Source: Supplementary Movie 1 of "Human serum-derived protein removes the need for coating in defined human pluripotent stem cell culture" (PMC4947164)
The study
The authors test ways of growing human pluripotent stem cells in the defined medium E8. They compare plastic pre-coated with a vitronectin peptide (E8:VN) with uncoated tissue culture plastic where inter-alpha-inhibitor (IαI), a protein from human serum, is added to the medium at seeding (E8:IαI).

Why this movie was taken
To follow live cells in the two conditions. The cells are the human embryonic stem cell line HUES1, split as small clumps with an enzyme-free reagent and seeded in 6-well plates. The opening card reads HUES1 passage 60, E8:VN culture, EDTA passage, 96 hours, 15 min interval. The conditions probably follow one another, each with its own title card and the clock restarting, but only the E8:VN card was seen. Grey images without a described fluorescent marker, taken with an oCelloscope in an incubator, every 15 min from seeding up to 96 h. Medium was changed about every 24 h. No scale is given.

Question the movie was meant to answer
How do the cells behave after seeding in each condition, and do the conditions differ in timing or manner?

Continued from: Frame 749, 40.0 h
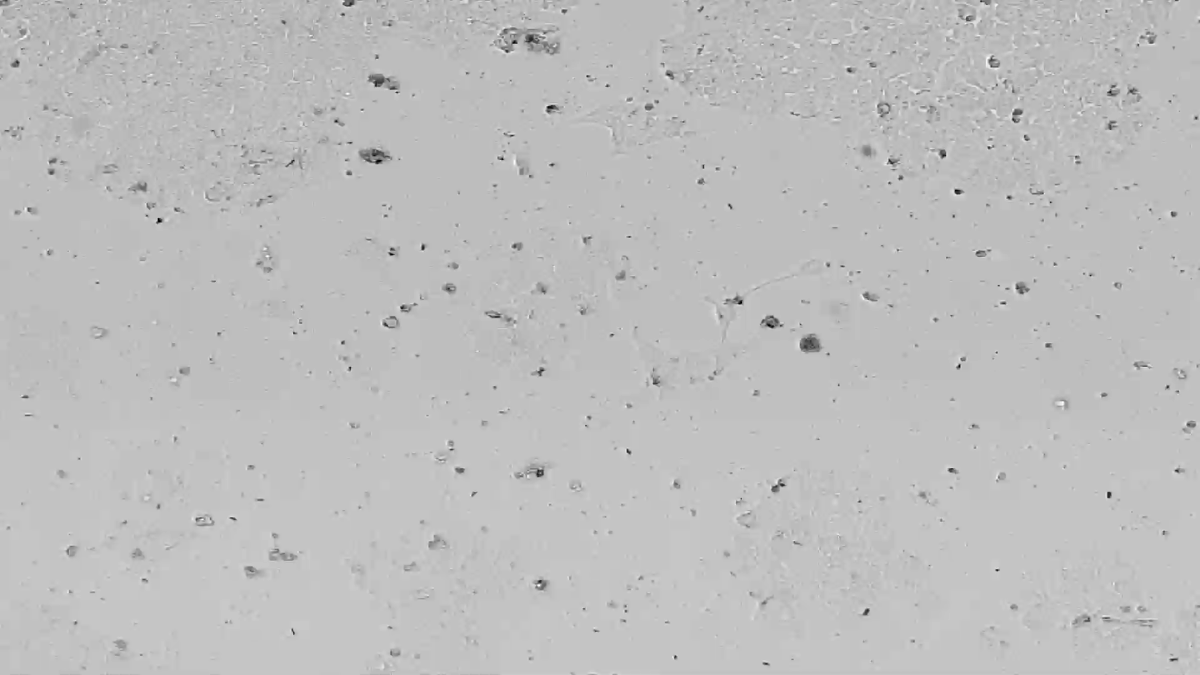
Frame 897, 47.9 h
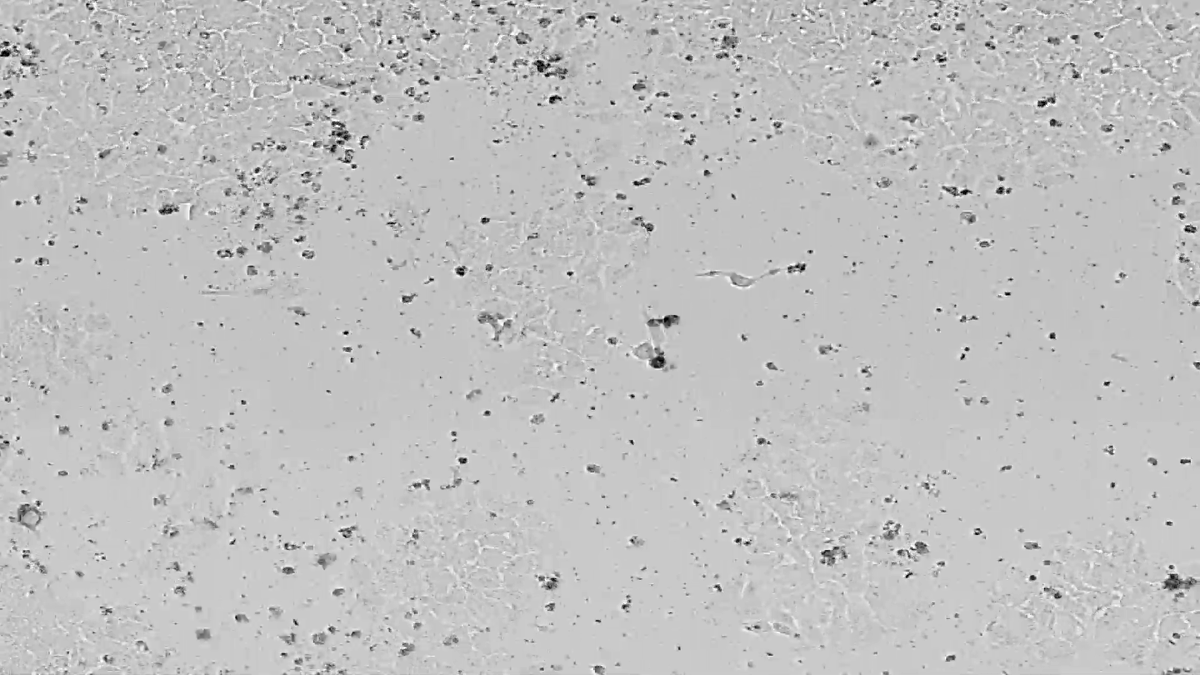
The established colonies are coalescing into larger epithelial sheets, while the small outlying groups keep failing. The two upper islands advance toward each other, and by 47.9 h cell outlines almost bridge the gap, with the stretched patch between them apparently absorbed. The central colony also widens while staying densely packed. Division probably supplies the cells, integrin-based spreading moves the margins over the peptide, and E-cadherin probably seals colonies that meet. Much of the apparent jump after 40.0 h, however, is restored focus and resettling dead material.

Beside the central colony, the stretched group carries a large round cell from about 40.6 to 42.9 h, becomes a grainy star by 43.7 h and ends as dark bodies joined by a strand. Rounding that long, without two daughters appearing, points to retraction and probably death rather than mitosis.

The thin strand between the separating daughters is gone by 40.3 h, and each remains spread on its own, as expected if it was a bridge that finally parted. The farther one becomes a two-pointed cell by 47.9 h. The nearer one becomes a spindle, shortens from about 44.5 h and can no longer be found by 46–47 h, so division alone does not secure a lone cell.

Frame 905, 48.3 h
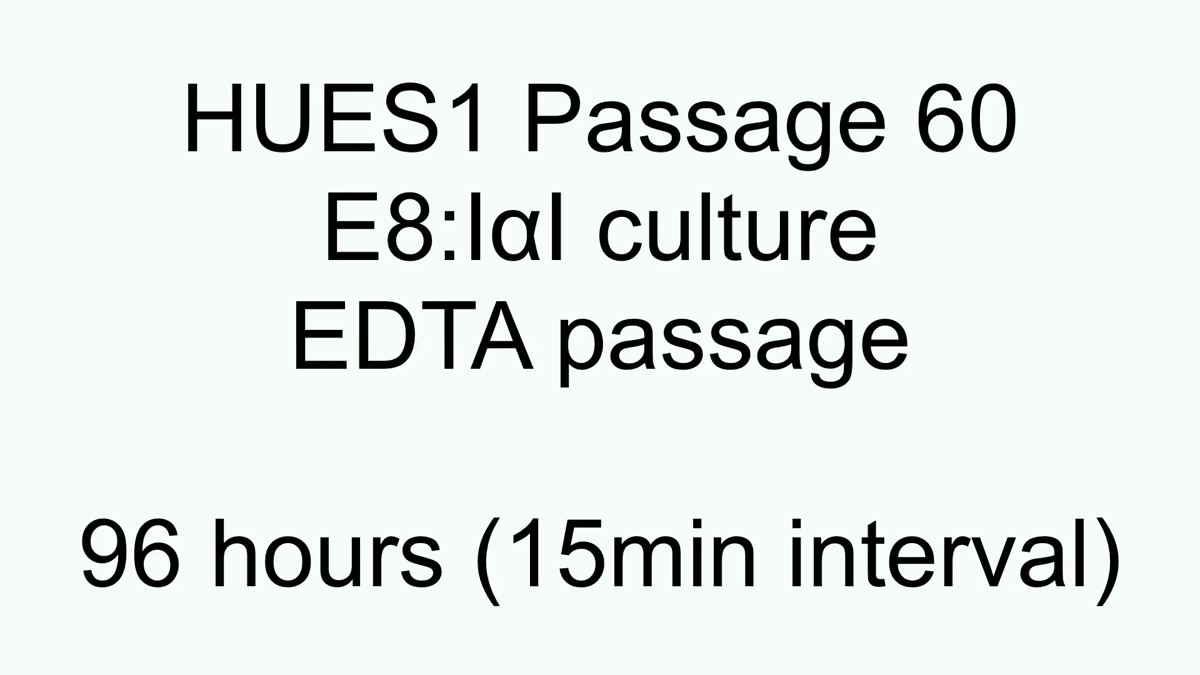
The experiment now starts over with HUES1 clumps that have no pre-coated vitronectin peptide beneath them. Only the E8:IαI card is visible, so these cells' attachment and survival cannot be judged yet. Passage number and EDTA splitting match the first run, so the main planned difference is the source of the foothold. Because IαI arrives in the medium, it could adsorb to the plastic and be gripped there, help cells deposit or organise their own matrix, or signal at the cell surface through integrins, FAK and Src. A route that must first build a surface might delay spreading, whereas direct signalling could act early.

The vitronectin run ended with separate colonies nearly joining, not a confluent sheet. Its cells filled about 45 labelled hours after the card, so if the run spanned the stated 96 h the labels ran about twofold slow, as suspected. The smallest intervals compared so far therefore probably lasted about half an hour. Elapsed time in this condition must be counted from the first image of cells, since a card may again use up labelled hours.

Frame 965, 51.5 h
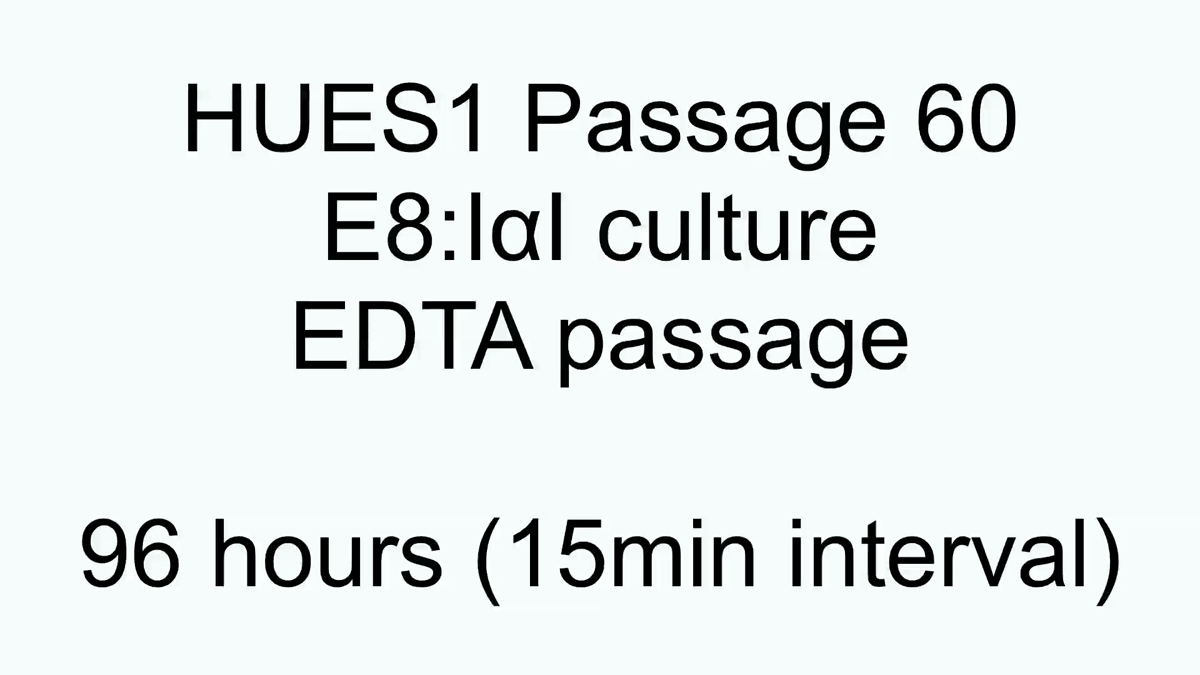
The HUES1 cells in IαI are still unseen: the title card stays up throughout, so these labelled hours carry no information about attachment, spreading or death, and cannot be read as a delay caused by IαI.

The first card was held for about as long, so the vitronectin cells labelled 3.4 h were imaged at or next to the start of recording. They were loose then, with irregular outlines but no stable positions, and most clumps held still in the images that followed.

That early sequence is the fair comparison for IαI. Clumps that keep sliding at first would fit a surface that has to be built or coated, while clumps that stop at once and flatten promptly would fit rapid adsorption or direct signalling, though movement and shape alone cannot separate these routes.

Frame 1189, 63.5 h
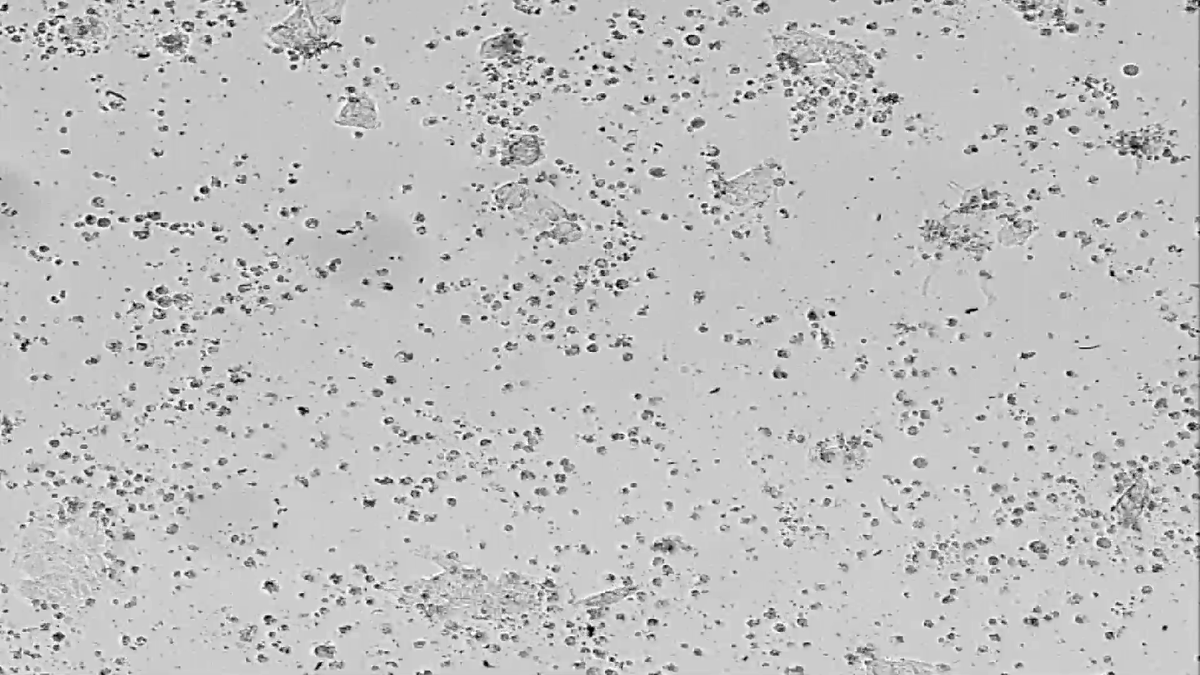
The HUES1 cells supplied with IαI sort into a few attached founders and many failing cells, without a pre-coated peptide. From 51.6 h, when cells first appear, several large clumps slide or roll past stationary neighbours and debris for about half a labelled hour, then stop by about 52.1 h. On vitronectin most clumps held still by the second sampled image. This hints at slightly slower firm attachment, as if the surface must first be coated, but these clumps are larger and the first images may not match in age.

Flattening then follows quickly. Two clumps at the lower centre form flat patches by 52.6 h, about one labelled hour after the first image, much as on vitronectin. IαI probably enables integrin-driven spreading, by adsorption or signalling, though no IαI-free culture is shown. The lower central patch and the left one are broad, flat islands by 61.5 h.

From about 52.4 h rounded cells loosen around most clumps, probably dying or never firmly attached, so IαI does not prevent early loss. One group contracts into a compact round cluster by about 57 h, and two patches beneath it become one elongated group, probably by spreading and joining. A flat patch to their right narrows and re-spreads. Division cannot be followed.

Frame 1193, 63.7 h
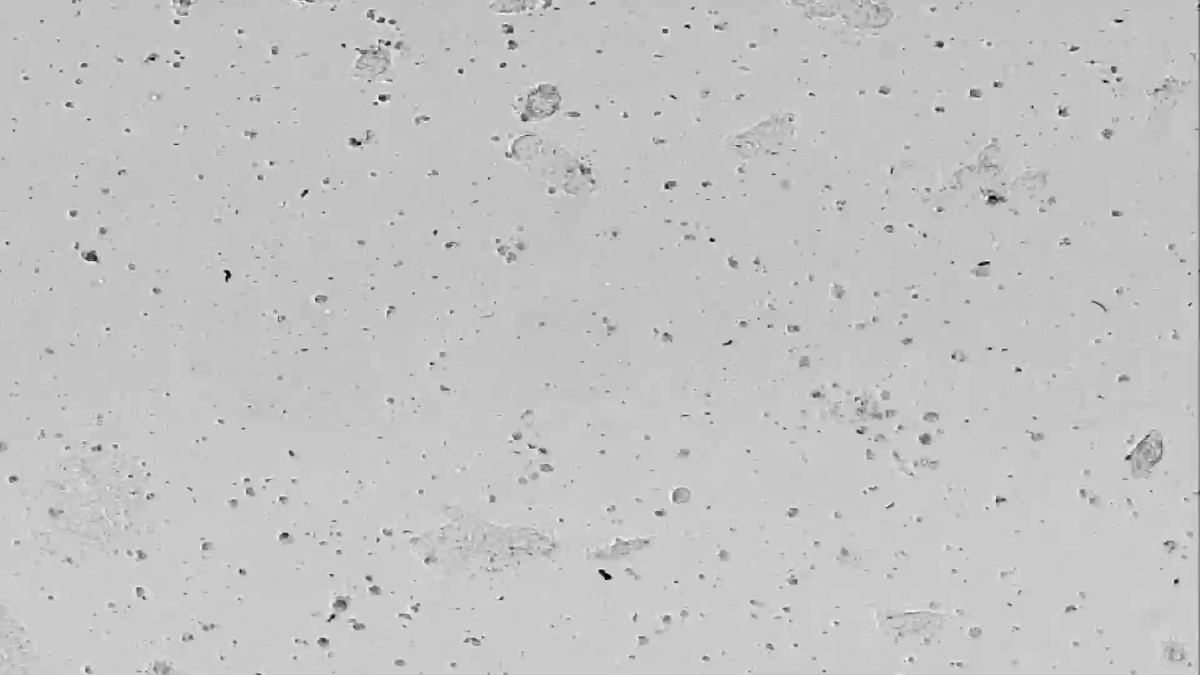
The IαI-supplied cells now pass their first adhesion test, and the founders on uncoated plastic resist flow much as those on vitronectin did. Most loose round bodies vanish in one step as the whole view shifts, almost certainly from a medium change. The elongated group, the compact round cluster above it, the lower central island with its neighbouring spindle, and the broad left island all keep their arrangement. Integrins therefore probably grip something fixed to the plastic, either adsorbed IαI or matrix the cells have laid down.

To the right, stripping the dark heap exposes thin, flat cells, and a compact oval group near the right edge is also left standing. Some hidden cells were thus attached beneath dead or unattached neighbours.

If IαI is given only at seeding, this change also removes much of the soluble protein, so later growth will test whether adhesion persists without it. The wash comes about as long after the card as in the first run, supporting aligned feeding schedules. Some lost bodies may settle back.

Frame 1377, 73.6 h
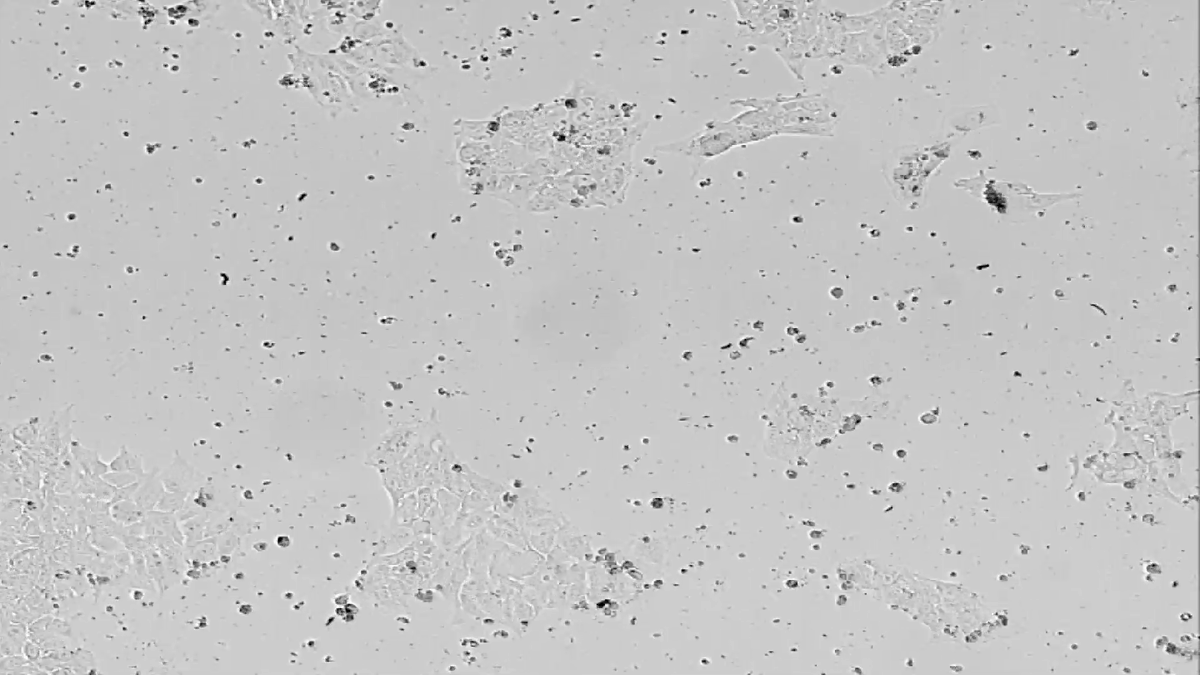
The founders in IαI are now expanding into cohesive colonies on uncoated plastic, even though the wash probably removed much of the soluble protein. Their integrins therefore probably hold onto retained IαI or cell-deposited matrix. The left and lower central islands widen steadily, and packed cell outlines persist as area grows, so division probably contributes, though no mitosis can be followed.

Compact clumps can be delayed founders rather than failures. The round cluster opens by about 66 h and joins the elongated group beneath it, forming one broad sheet by 73.6 h. The right-edge oval gains a thin margin by about 68.5 h, sends out pointed protrusions by 69.3 h and then flattens into an angular, stretched group. The comparable clump on vitronectin mostly broke up but also yielded at least one spread cell, so late attachment is not peculiar to IαI.

Small groups remain contractile: the upper triangular patch repeatedly narrows and re-spreads, while its right-hand neighbour draws in and separates. At a similar time after the first cells, colonies here cover about as much of the field as on vitronectin, roughly a quarter, but one field and different starting clumps cannot establish equal or faster growth.

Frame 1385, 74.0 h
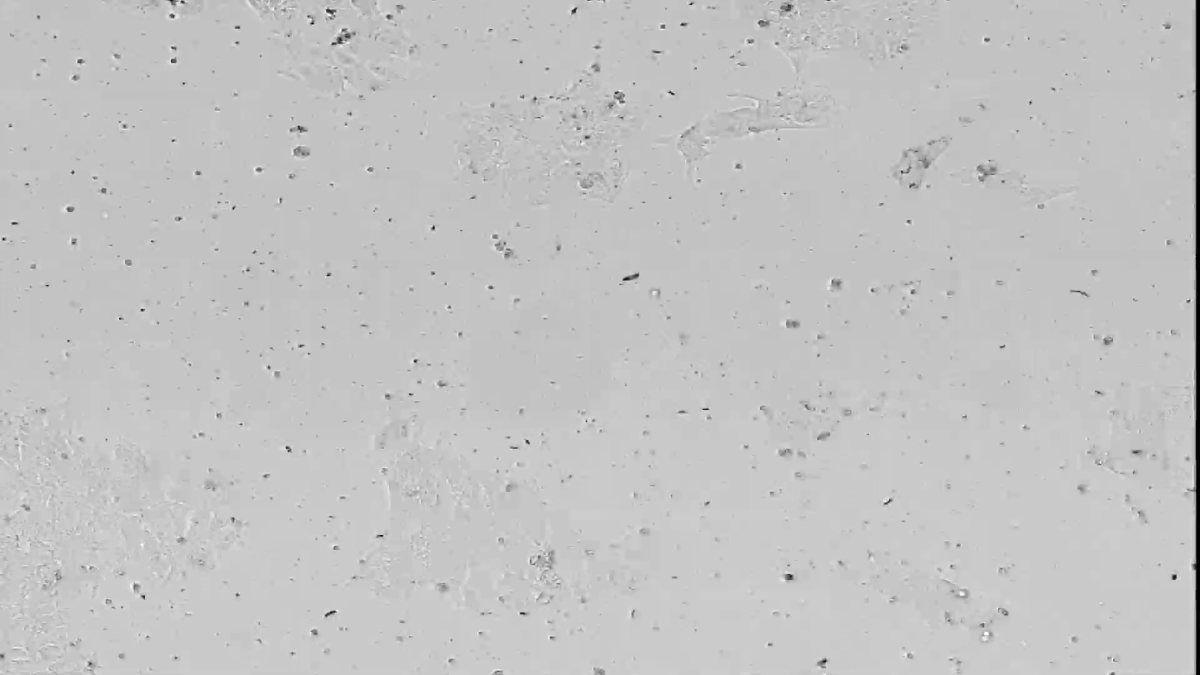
The IαI-supplied colonies keep their hold through what is almost certainly a second medium change. The view shifts by 73.7 h, and most loose dark bodies are gone one image later, while the left and lower central islands, the broad upper sheet and the stretched groups keep their arrangement. If IαI was given only at seeding, little should remain in solution, so integrins are probably gripping retained IαI or matrix the cells have laid down. The colonies look fainter mainly because focus changed, so small losses, especially from the right-edge group, cannot be excluded.

The dark heap on the stretched cell at upper right largely washes off, leaving a small rounded cluster and the thin cell beneath, so most of it was probably dead material. The upper elongated patch holds at its right end. At its left end a downward prong appears while the loose bodies are still in place, and the long left tip then fades, leaving an end bent downward. The remodelling therefore began before the loose material was swept off and was probably active protrusion and retraction, although flow may have hastened the tip's loss. No growth can be inferred.

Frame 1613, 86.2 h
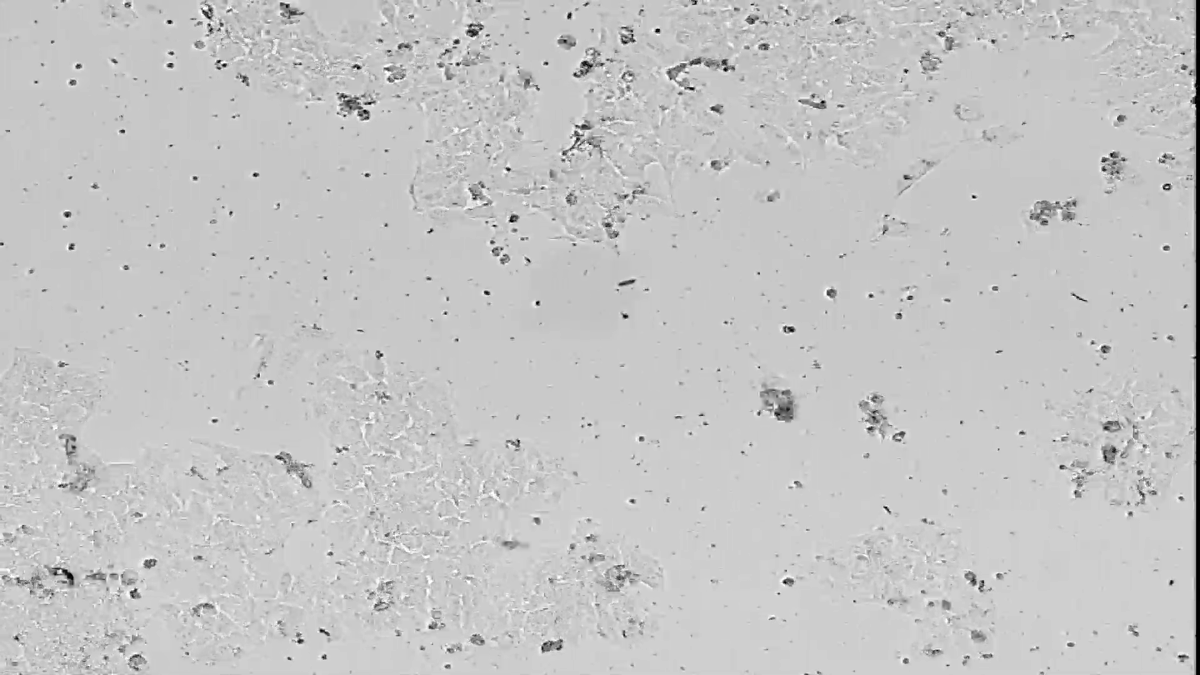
The IαI-supplied colonies are fusing into continuous epithelial sheets on uncoated plastic. The upper elongated patch joins the broad sheet by 76.0 h, so its altered tip did not prevent spreading. By 82.1 h, long pointed cells frame a gap between this sheet and the colony to its upper right, and cells largely fill it by about 86 h. The left and lower central islands also close most of their gap by 86.2 h. Integrin-based protrusion probably bridges gaps before E-cadherin seals them. Stationary debris confirms that margins advance, and area grows with cells still packed, so division probably supplies cells.

The sheet is under tension and can open from within. Around 77.3 h a smooth-edged hole appears inside the broad upper sheet and a slit opens below it by 79.4 h, much larger than single cells; neighbouring cells later cover most of them. Actomyosin pull at the rim probably outdoes cell contacts there, perhaps where cells were lost.

Small groups diverge. The isolated spindle group right of centre stretches, bulges at 82.1 h and becomes a dark, bumpy cluster, drawing in its last spread tail by about 86 h, probably dying; the small upper right group follows a similar course. The right-edge group becomes a broader colony, confirming that it survived the wash.

Fusion comes earlier after the first cells than on vitronectin, but colony spacing could explain that.

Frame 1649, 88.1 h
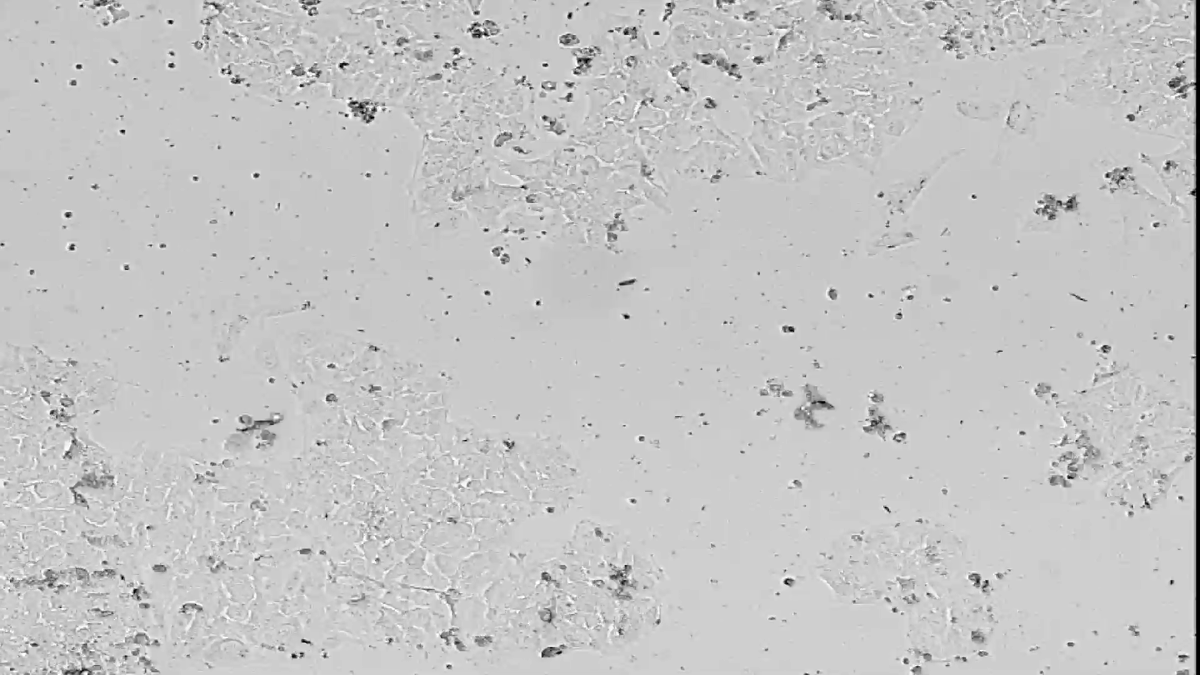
The IαI-supplied colonies mostly consolidate, their outer margins barely advancing, while isolated cells remain strongly contractile. The narrow bare channel inside the upper sheet largely fills with outlined cells, probably as neighbours spread inward and join through E-cadherin; division cannot be followed.

The dark, bumpy cluster right of centre, which I judged to be dying, first elongates. By 87.4 h it has split into a small remnant near its old place and a larger flattened body that has moved away, and by 88.1 h that body is lobed. Nearby debris stays put, so flow is an unlikely cause. At least one cell there is probably still alive, gripping and contracting, although its fate is open.

A thin pointed cell also becomes visible beside the small upper right group, so its dark bodies need not mean total loss. Above the lower sheet, thin stretched cells shift outward over bare plastic, suggesting migration. Dark material gathered along that sheet's rim ends as a lobed cluster just beyond it, either a retracting cell or debris carried by moving cells.

